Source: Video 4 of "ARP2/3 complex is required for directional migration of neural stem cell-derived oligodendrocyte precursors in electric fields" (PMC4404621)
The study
The authors derive oligodendrocyte precursor cells (OPCs) from neural stem cells of embryonic mouse brain, grow them as clusters called oligospheres, and film cells migrating out of them with or without an applied direct-current electric field. They compare ARPC2+/+ (wild-type) cells with ARPC2−/− cells, which lack a subunit of the actin-nucleating ARP2/3 complex.

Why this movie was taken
It is the wild-type, field-exposed condition, to be compared with wild-type cells without a field and ARPC2−/− cells with and without one. One ARPC2+/+ oligosphere, seeded 10 to 18 h earlier on a poly-ornithine/laminin-coated surface, is filmed in a field of 200 mV/mm. Greyscale transmitted light (looks like phase contrast), no fluorescent marker, single panel. The paper states one image every 5 min for 2 h. No clock, scale bar or pole labels are visible in the frames supplied. The cathode side is not stated for this movie; in the paper's separate fixed-oligosphere experiment it was on the right.

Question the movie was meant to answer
How do wild-type cells around an oligosphere move and orient during exposure to an electric field, and does this differ between sides of the sphere?

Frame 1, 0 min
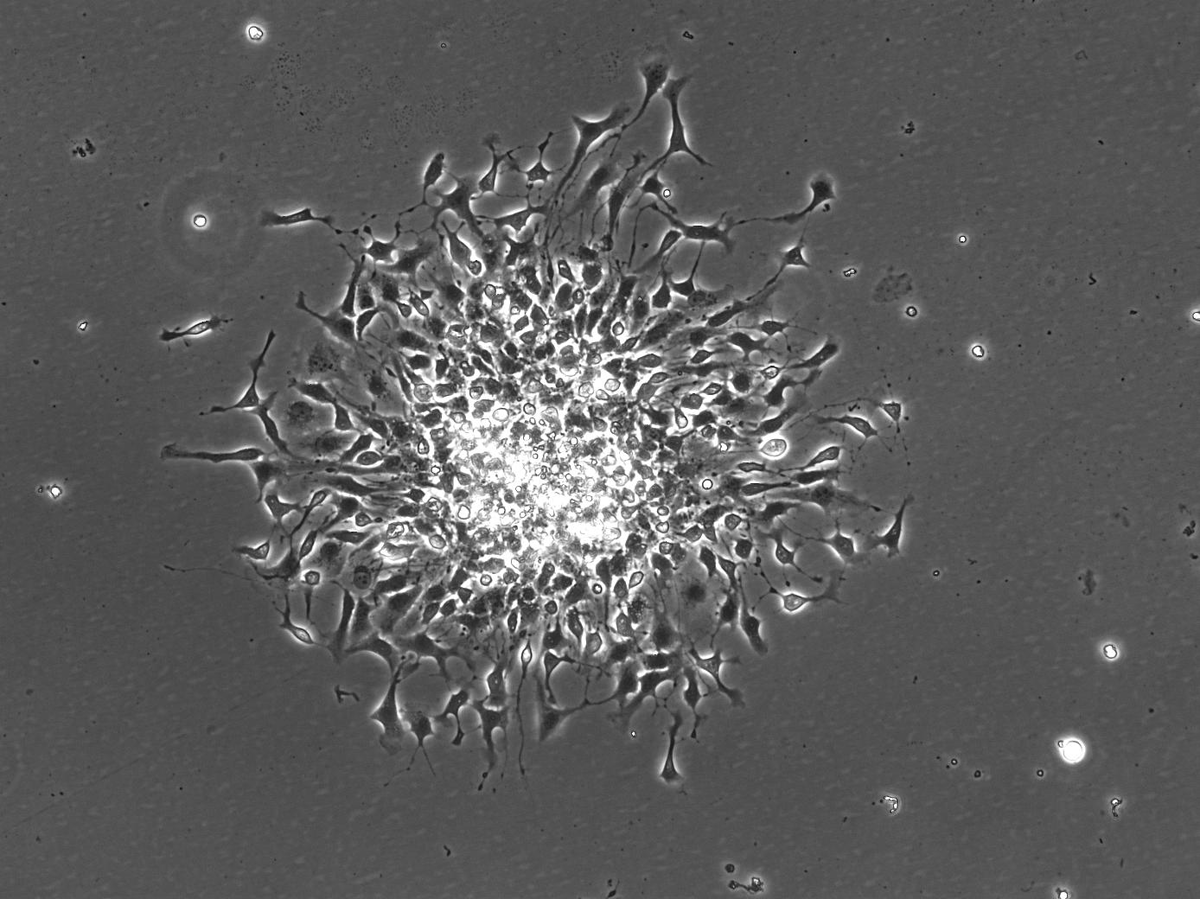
An oligosphere is a cluster of oligodendrocyte precursors that empties itself onto the dish: cells leave the piled-up core, grip the laminin, probably through integrins, and crawl outward. OPCs usually extend a leading process, anchor its tip and then pull the cell body after it. Known from other motile cells, ARP2/3 nucleates branched actin that pushes out broad leading edges. These wild-type cells have the complex intact, so the movie asks whether a 200 mV/mm field can override outward dispersal and steer cells toward one pole, which would make the two sides of the sphere behave differently.

Dispersal is already well advanced after 10 to 18 h of attachment. The core still refracts strongly because its cells are rounded and stacked, while those around it have flattened into a crowded halo. Toward the rim, bipolar and multipolar cells lie mostly along radii, many with a process pointing outward and some with a fan-like tip, and a few have separated completely. A few broad, flat, granular cells among them may be another glial or progenitor type, but morphology alone cannot identify them. The halo is uneven yet surrounds the core on every side, so no common orientation along a field axis is evident. One frame cannot show movement.

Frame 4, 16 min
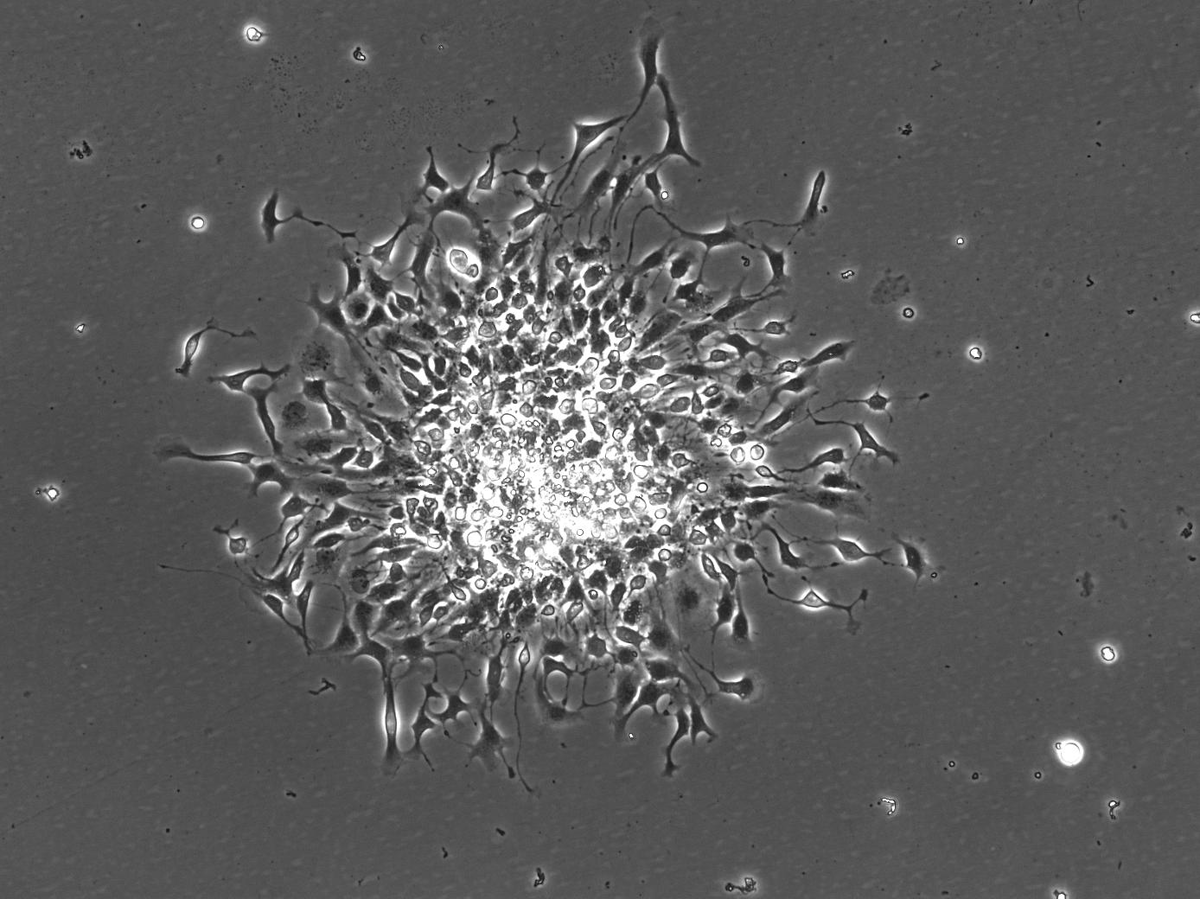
The precursors at the rim are mostly repositioning their processes rather than advancing as a front, so within 16 min individual cells change direction while the sphere's outline barely grows. On the flank with a large, rounded cell at the halo's edge, several cells push new or longer processes outward, and one shifts its body outward behind a branching tip. On the opposite flank, the detached cell bends and extends a process back toward the sphere, and a nearby tethered cell loses its outward process and arches inward. These cells on both flanks therefore lean the same way, as field steering would predict, whereas pure dispersal would keep both outward. Others do not fit, and the cathode side is unknown, so this is only a hint. ARP2/3-driven actin probably supports the fast remodelling.

The sphere also proliferates: that rounded cell becomes two adjoining round cells between 10 and 16 min, almost certainly a mitosis. Another cell rounds up elsewhere in the halo and may be preparing to divide.

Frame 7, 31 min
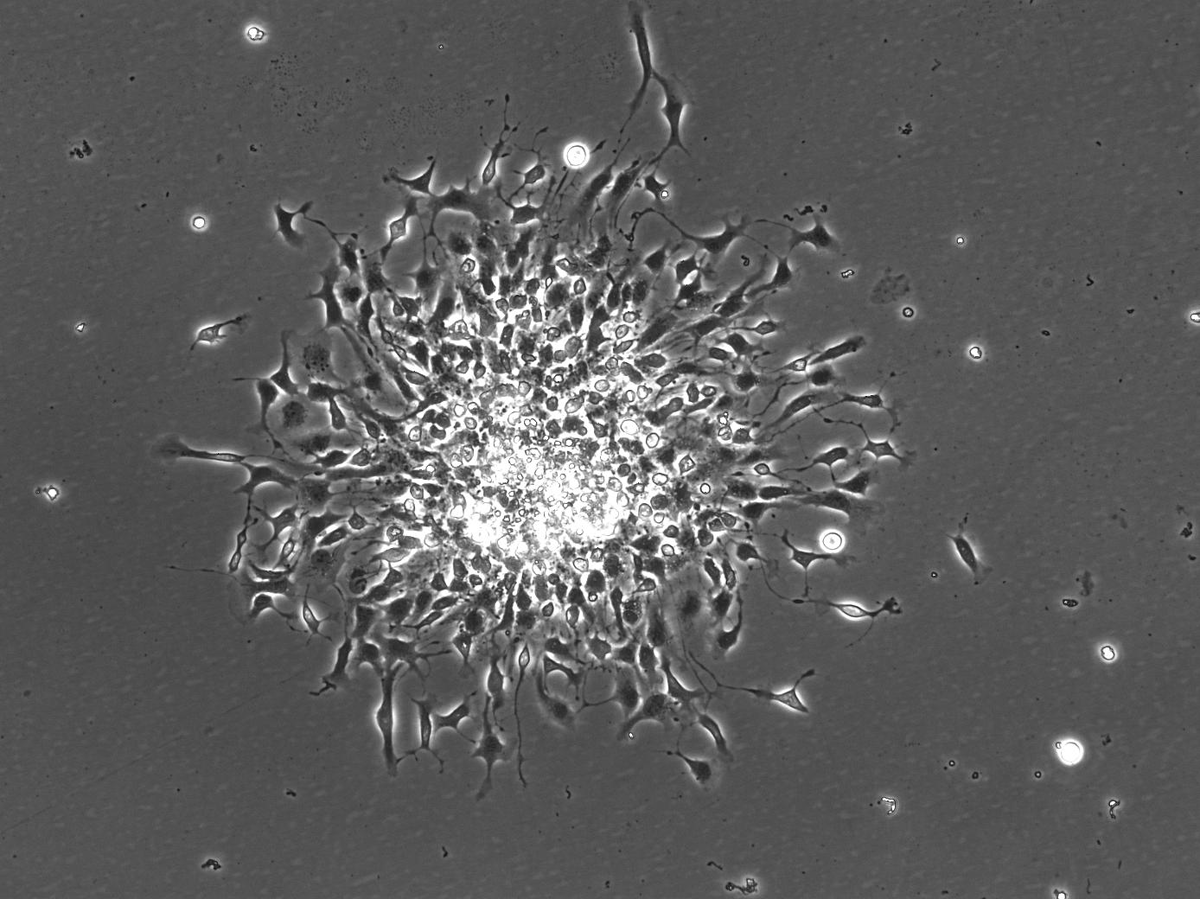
The precursors now translocate as well as reorient, and a shared lean shows in some rim cells on both flanks. On the flank where the first mitosis occurred, an outermost cell breaks its tether to its neighbour by 21 min and crawls outward about a body length by 31 min, while two other rim cells there pull their bodies outward. On the opposite flank, the detached cell swings its axis toward the sphere and moves inward, and a cell above it shortens its sphere-directed process, drawing its body in. This inward movement is local: farther along the same flank, beyond the tip cell, rim cells still move outward and one pushes out a broad, thin fan. Galvanotaxis could explain the inward cells better than simple dispersal, but contact with the sphere could also pull them in.

Proliferation continues alongside. The cell suspected of preparing to divide becomes two by 21 min, and both daughters lose their round shape by 26 min. Two rim cells round up, probably entering mitosis; one is the neighbour just released, so its loss of adhesion may have helped free the migrant.

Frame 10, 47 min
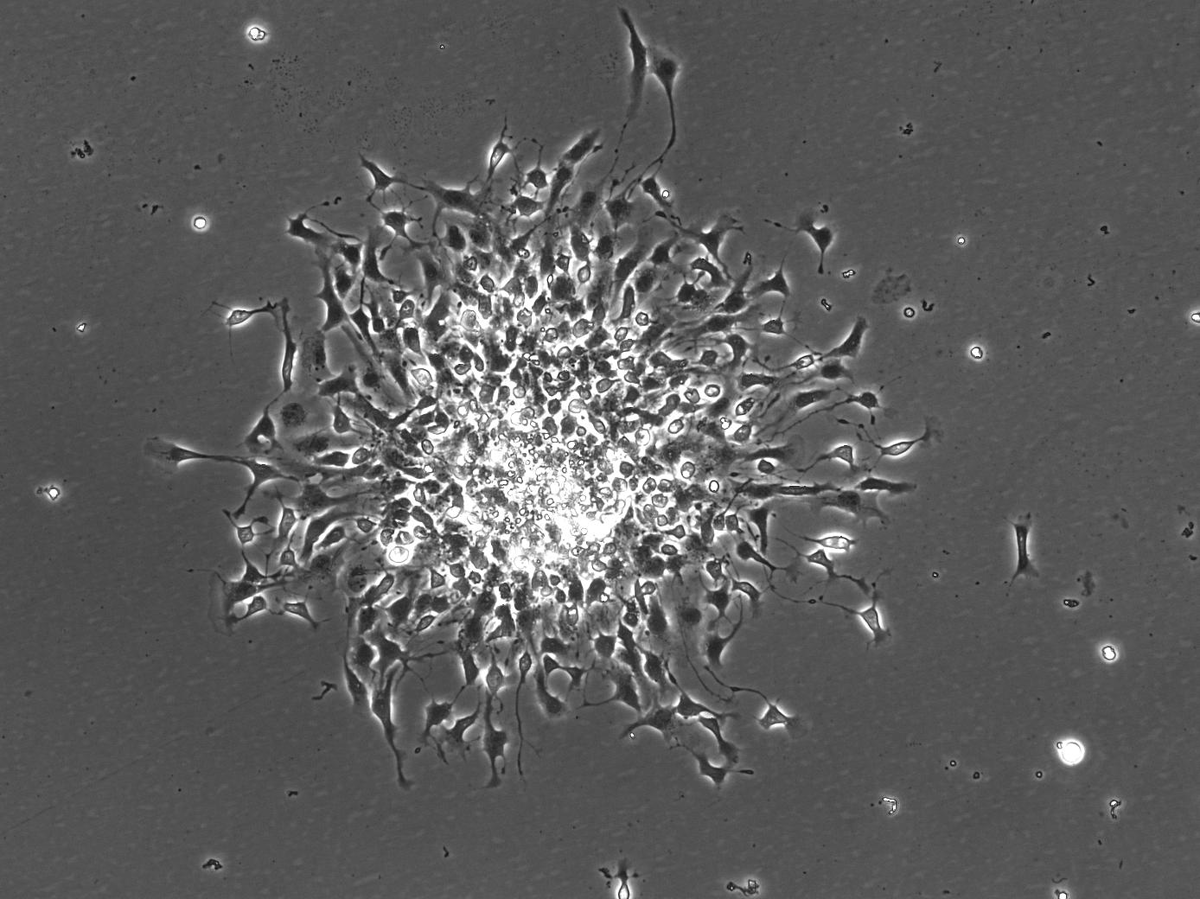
The precursors keep moving in the shared direction on part of the rim, which galvanotaxis could explain better than pull from the sphere. The free migrant on the outward-moving flank travels on by about a body length, yet turns its long axis across its path and flares at both ends, so it moves broadside rather than behind a single leading process. Several rim cells there also advance. On the opposite flank, the detached cell was already moving inward before it visibly touched a rim cell's process at about 42 min, though unseen fine contacts could have acted earlier. Between the flanks, one cell shifts a little sideways along the rim in the same direction.

Dispersal persists elsewhere: the tip cell on the inward flank shifts its body toward its outward end, cells beyond it spread outward behind a broad fan, and one of the outlying pair moves farther away, stretching its trailing process. From well outside the sphere an isolated cell enters view by 42 to 47 min, crawling toward the sphere.

Both rounded rim cells prove to be mitotic. One is two smaller cells by 37 min, which respread by 42 min; the migrant's former neighbour is a joined pair by 42 min and elongates by 47 min.

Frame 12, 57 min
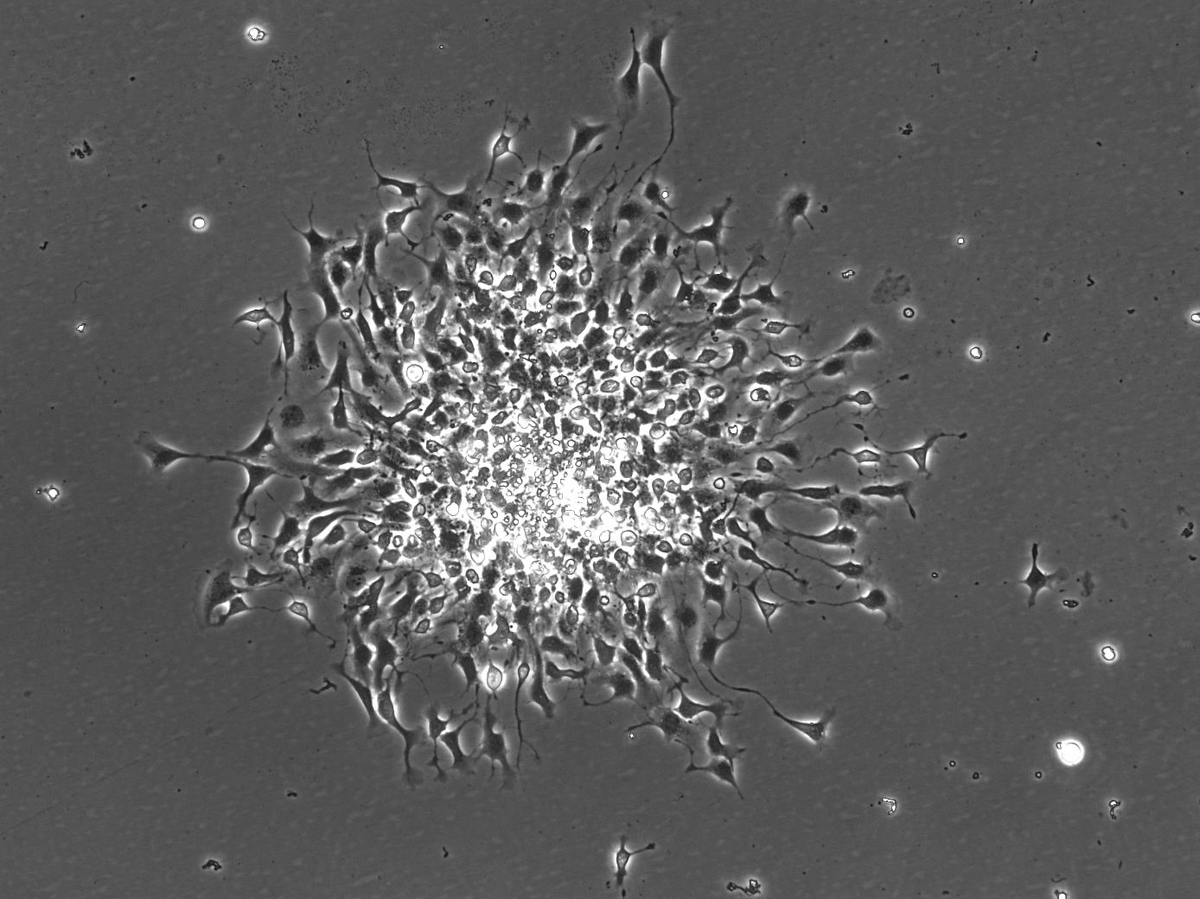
The shared drift continues but is a bias, not uniform steering. On the outward-moving flank, a tethered cell pulls its body outward behind a fan-like tip, paying out a long trailing process, and another rim cell advances with a new leading process. On the opposite flank, the detached cell shifts inward again, and two rim cells above it move inward, one leaving a thin process behind. The isolated cell well clear of the sphere first crawls toward it by 52 min, across the drift axis, then stops and by 57 min extends a process obliquely along the drift; no contact with the sphere is visible.

Exceptions remain: the free migrant slows and becomes multipolar, a detached cell between the flanks turns back against the drift, and an inward-flank tip cell creeps outward with a spreading end. Farther along that flank a pair of cells advances outward behind a broad, thin sheet, directly against the drift. Probably the field biases which protrusions persist, while each cell keeps remodelling its actin.

A rounded halo cell becomes two by 52 min and its daughters are flattening by 57 min; two others round up, probably for mitosis.

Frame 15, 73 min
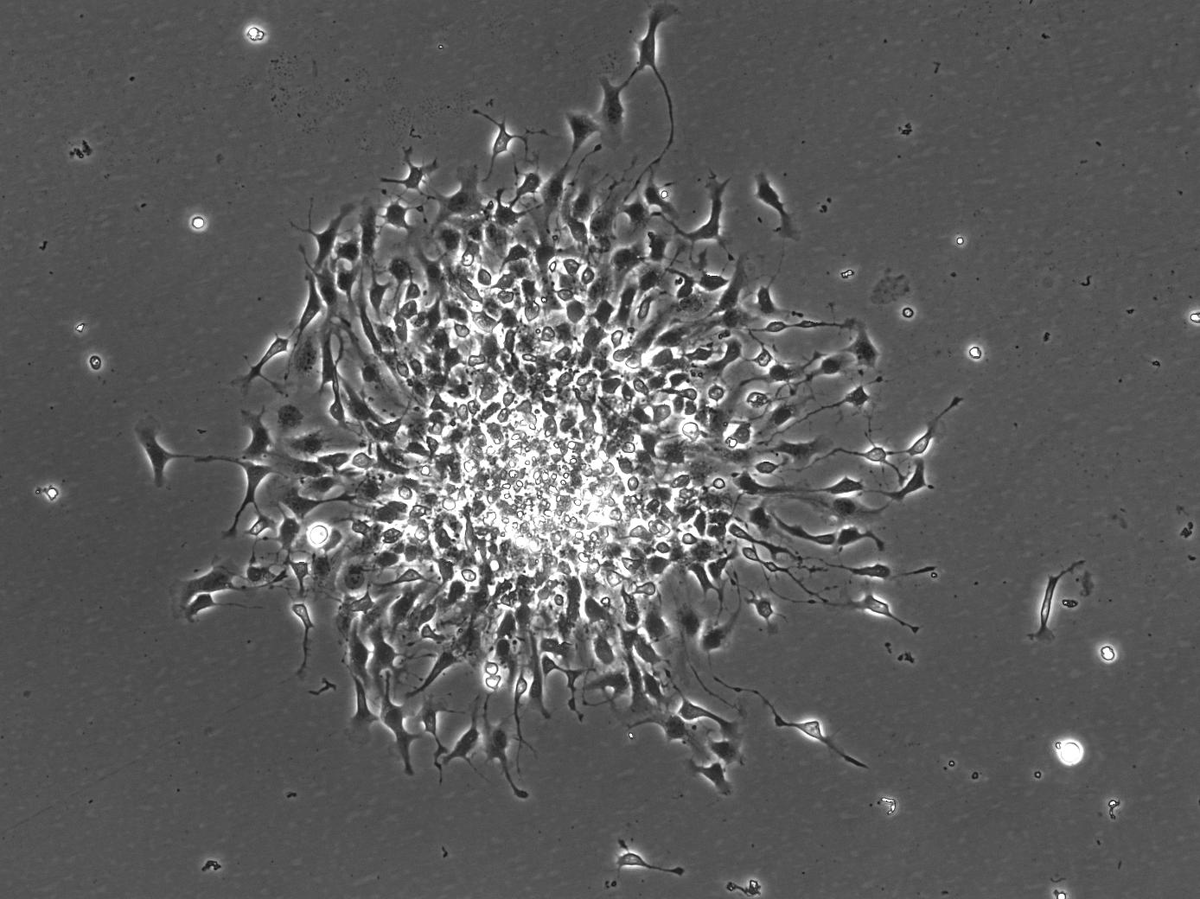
The precursors keep their shared bias, now mostly by reshaping, and the two flanks begin to differ in cell orientation. On the outward-moving flank, where cells stay radial, the tethered cell and a rim cell above it replace broad, fan-like tips with narrow processes extended farther out, while their bodies gain little net ground; another cell there advances behind a long process. The free migrant creeps on but stretches almost across its path. On the opposite flank, the detached cell continues inward and lines up along the rim with its neighbour, and a cell above them withdraws its outward process and shifts inward. By 68 to 73 min the cells along this stretch have lost their radial order and many lie along the rim, across the drift axis. The isolated cell clear of the sphere strengthens its process in the drift direction, again fitting galvanotaxis.

Exceptions persist: the two fan-bearing cells farther along the inward flank push outward, the detached cell between the flanks keeps moving against the drift, and one of the outlying pair crawls back toward the sphere. Local contacts and spontaneous protrusion probably still compete with the field.

Both rounded cells noted earlier divide, by 68 and 73 min, confirming mitosis; another rounds up on the inward flank by 68 min.

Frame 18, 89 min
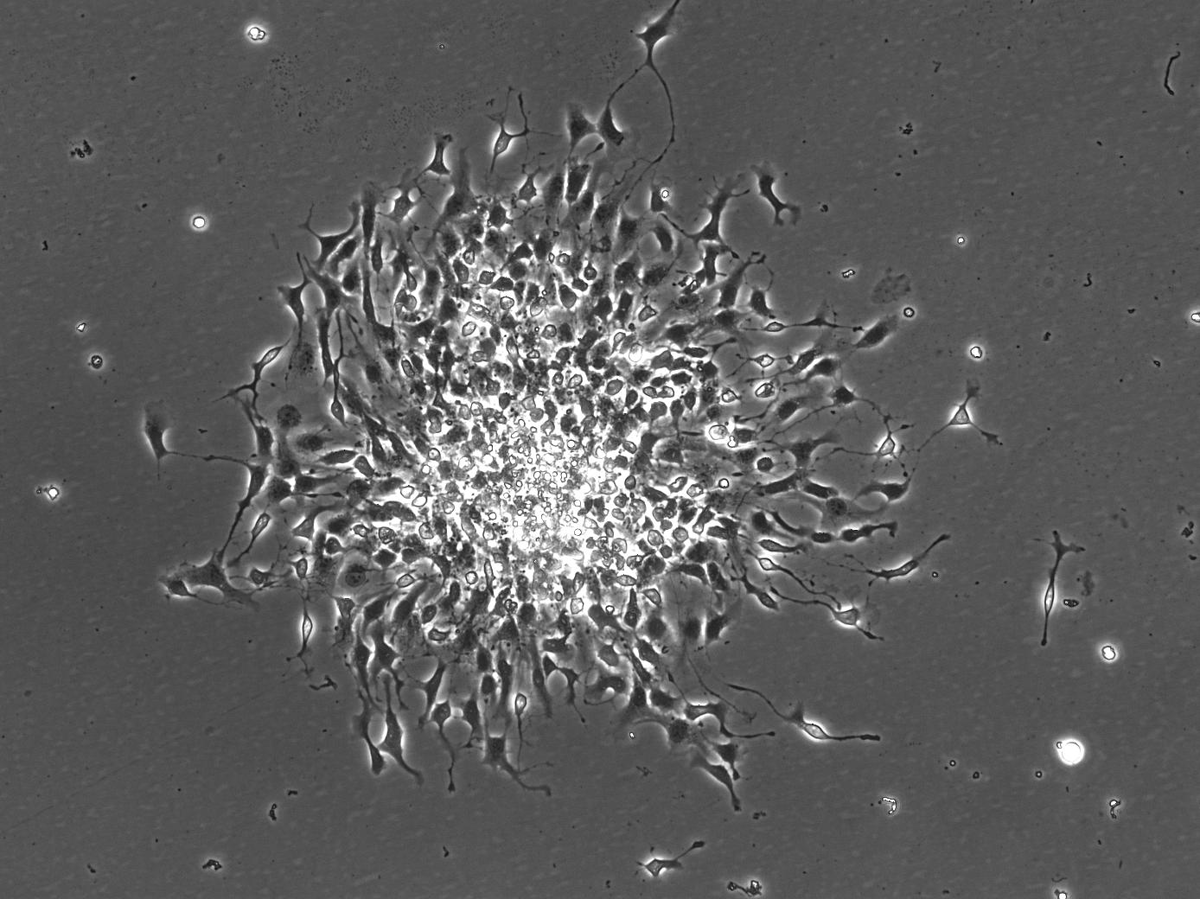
The precursors now steer mainly by re-aiming their leading processes, with some bodies following. Between the flanks, the lower tethered cell swings its process from obliquely outward onto the shared drift axis and lengthens it, a nearby rim cell curves its tip the same way, and a rim cell on the opposite margin moves along the drift. Such turning away from the radial path favours galvanotaxis over dispersal. The isolated cell clear of the sphere briefly shortens, then moves its body in that direction and re-extends.

On the outward-moving flank, one rim cell advances well beyond its neighbours, drawing out a thin rear process, and another follows lower down. Two others there recoil toward the sphere, and the free migrant stalls, stretched across the drift. On the inward flank, net shift is slight and a lower cell spreads outward, so the bias remains partial. Probably the field stabilises favourably placed protrusions while adhesion and tethers limit travel.

The inward-flank cell that rounded up divides by 78 min, and its daughters flatten by 83 min.

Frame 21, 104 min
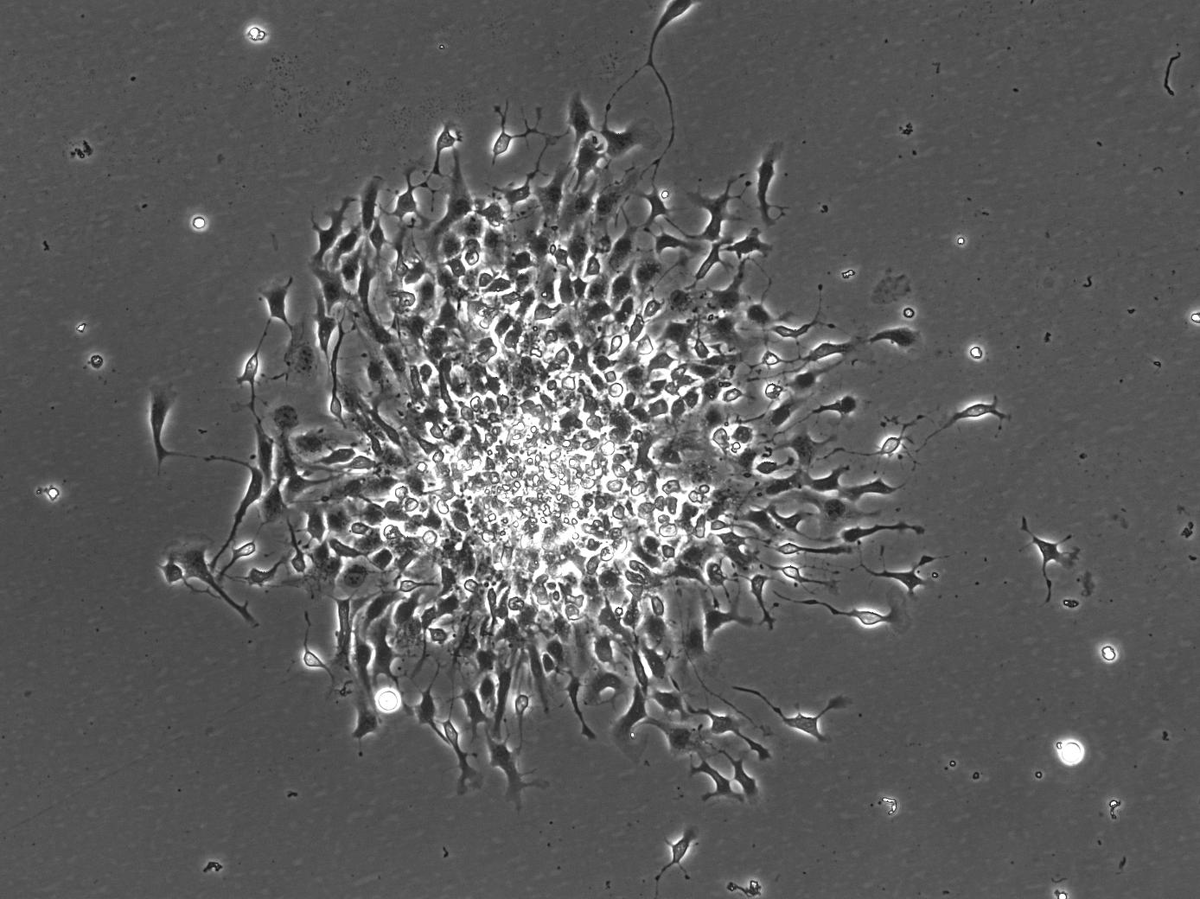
The inward flank now reorganises along its whole length: by 99 to 104 min its rim cells, including those farther along that had stayed mostly radial, lie more along the rim than outward. They gain no ground in the drift direction; if anything they shift slightly outward, so their alignment is uncoupled from travel. Cells on the outward-moving flank remain radial, so the two sides differ more in orientation than in movement.

On the outward-moving flank steering is still reversible. The outermost tethered cell replaces its three-armed shape with a body stretched along the drift. A lower rim cell turns from an oblique course onto the same axis behind a broad tip, and others edge outward. The isolated cell clear of the sphere moves obliquely, along the drift but also toward the sphere, so it supports galvanotaxis less cleanly than before. In contrast, the lower tethered cell gives up the long process noted at 89 min and forks without advancing, while the free migrant shortens into a multipolar form. Between the flanks, an outlying cell keeps leaving the sphere, stretching its tether. Probably the field biases protrusion while actin turnover, adhesion and tethers repeatedly reset it.

Toward the lower inward flank, an elongated rim cell narrows by 94 min and rounds by 99 min, probably entering mitosis; it has not divided by 104 min.

